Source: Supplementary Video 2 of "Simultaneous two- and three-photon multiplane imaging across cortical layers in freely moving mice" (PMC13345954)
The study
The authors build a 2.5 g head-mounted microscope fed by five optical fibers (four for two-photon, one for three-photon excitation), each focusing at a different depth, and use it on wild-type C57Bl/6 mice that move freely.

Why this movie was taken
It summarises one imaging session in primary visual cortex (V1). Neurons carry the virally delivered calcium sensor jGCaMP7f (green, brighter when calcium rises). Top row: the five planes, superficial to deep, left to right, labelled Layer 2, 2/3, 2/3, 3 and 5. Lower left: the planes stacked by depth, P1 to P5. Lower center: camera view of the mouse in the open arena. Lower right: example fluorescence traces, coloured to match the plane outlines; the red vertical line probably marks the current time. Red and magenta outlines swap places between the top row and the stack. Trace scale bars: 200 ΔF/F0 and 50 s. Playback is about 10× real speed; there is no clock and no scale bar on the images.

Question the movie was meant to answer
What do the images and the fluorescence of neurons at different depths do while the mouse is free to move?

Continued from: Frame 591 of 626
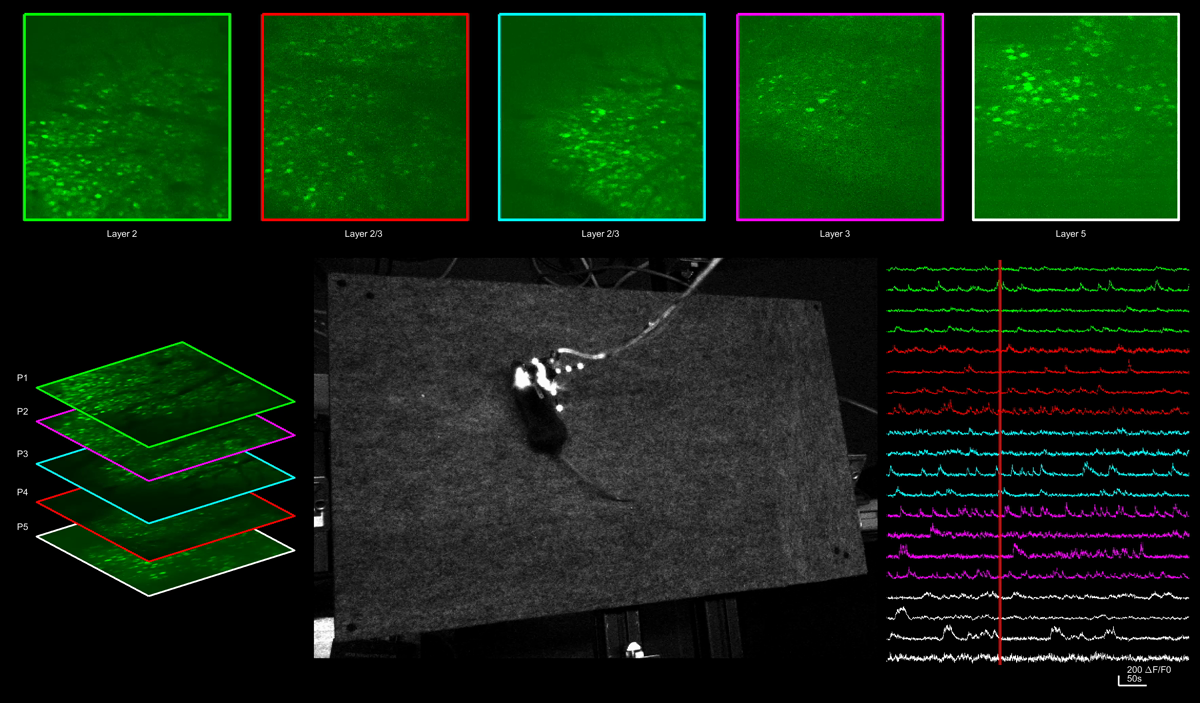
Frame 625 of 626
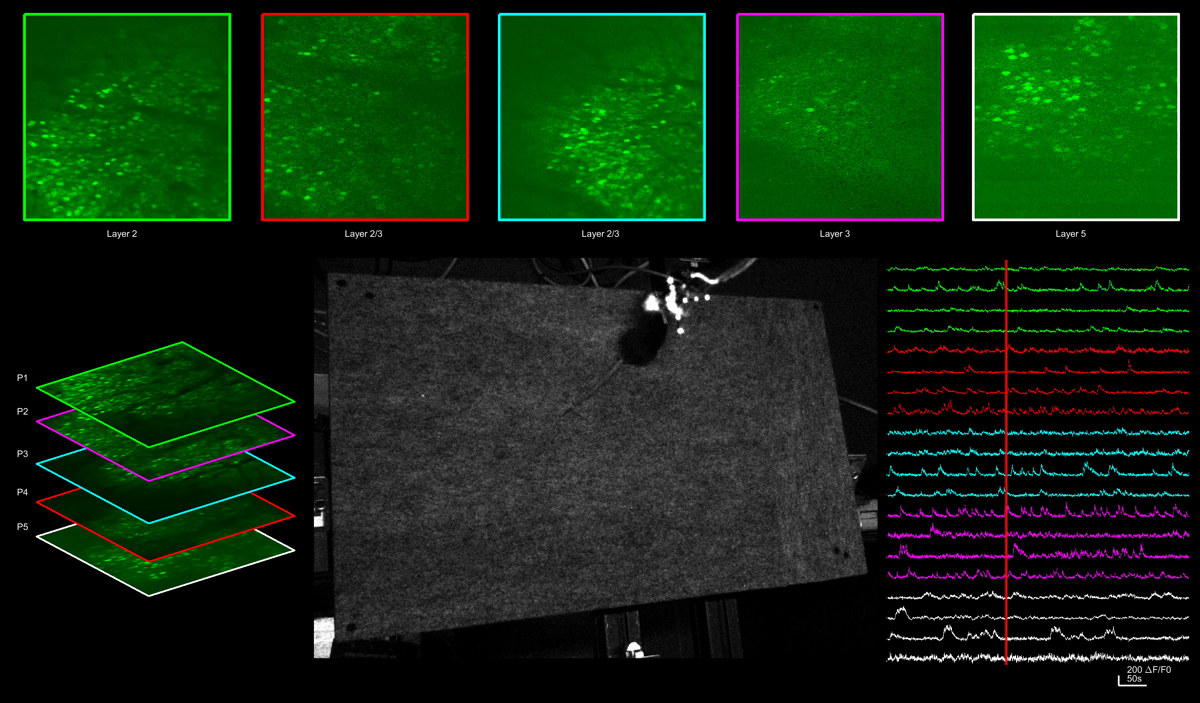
V1 ends the movie with activity building in the deeper layer 2/3 plane and in a layer 2 cell as the mouse reorients and dashes to the border. Over about 12 s the mouse veers one way, swings back the other, walks slowly and then holds its body while turning its head. A fast turn of roughly a right angle and a short dash follow, and it reaches the far border with its head at the edge. The layer 2 soma whose transient the cursor has already passed brightens during the pause and is near its peak on arrival, so its burst is under way rather than finished.

In the deeper layer 2/3 plane about two thirds of cells are brighter and mean soma contrast is up by about a fifth, with roughly one cell in six strongly so. Layer 2 hardly changes on average and layer 3 dims by about a tenth, so this is not a rise at all depths. The layer 5 cell that fired on the walk inward has faded, although its cluster stays bright. A small axial shift could add to such opposite changes.

The same clusters remain identifiable after repeated turns, so the recording can follow populations across depths during free movement. What drives each cell would need repeated, aligned behavior to resolve.

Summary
V1 neurons across layers 2 to 5 stay readable while the mouse explores. Most change activity as individuals, with a few modest episodes shared by many cells. Spiking lets calcium into a neuron, jGCaMP7f binds it and brightens, so each transient is a smoothed report of firing. Times are estimates from about 0.3 s of real time per frame, roughly 190 to 210 s in all.

In the first 30 s the mouse visits an edge, turns and moves inward as one layer 5 example's long transient rises and falls; at about 18 s a large layer 3 soma switches on and stays bright, with small dips, to the end. Near 57 s a short burst runs through a subset of layer 2 and 2/3 cells as the mouse leaves an edge. From about 88 to 105 s a second layer 5 cell surges while many cells in all five planes gain; it fades by about 115 s and fires again later. At about 140 s the whole layer 5 image dims abruptly during a fast turn, then recovers. In the last 10 s a layer 2 cell and much of the deeper layer 2/3 plane brighten.

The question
The movie answers it partly. Soma clusters in all five planes stay identifiable through edge visits, crossings and fast turns (frames 1, 181, 383, 555 and 625), so cells can be followed across depths during free movement. The images shown have no visible sideways shift, but sudden whole-plane changes (layer 5 near 285 and 459) show that focus or light delivery still varies. Most example traces can be matched to somata in the plane of the same top-row outline, once one allows for a cursor that runs ahead of the images by about 2 s at the start and 10 s at the end. Fluorescence changes are mainly cell-specific, and sudden head movements (frames 551 to 571) bring no layer-wide response. What drives each cell is not shown: each behaviour occurs few times, and any link to firing assumes that the camera and the images are in step.

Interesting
1. Layer 5 example cells produce elevations of about 15 to 20 s (near frames 20 to 80 and 295 to 350), far outlasting jGCaMP7f's decay. This could be sustained or repeated burst firing, or strong calcium buffering by the sensor. Moderately sure they are long, unsure why. Test with simultaneous electrophysiology and lower sensor expression.

2. Around frames 290 to 345, mean soma contrast rises 12 to 19% in all five planes, starting as the mouse turns back to an edge and lasting into a fast crossing. This could reflect shared visual, vestibular or arousal drive, partly mixed with an optical shift. Low confidence in the cause, as it is a single episode. Align many reversals in light and darkness, with pupil and head tracking, against time-shuffled data.

3. Layers 3 and 5 fluctuate together (correlation of mean soma contrast about 0.7), as do layer 2 and the two layer 2/3 planes (about 0.6 to 0.7), beyond what time-shifted data give. This could be shared activity at neighbouring depths, small axial shifts, or light crossing between channels. Confident in the pattern, unsure of the cause. Add a calcium-insensitive red marker in the same cells and check whether it changes too.

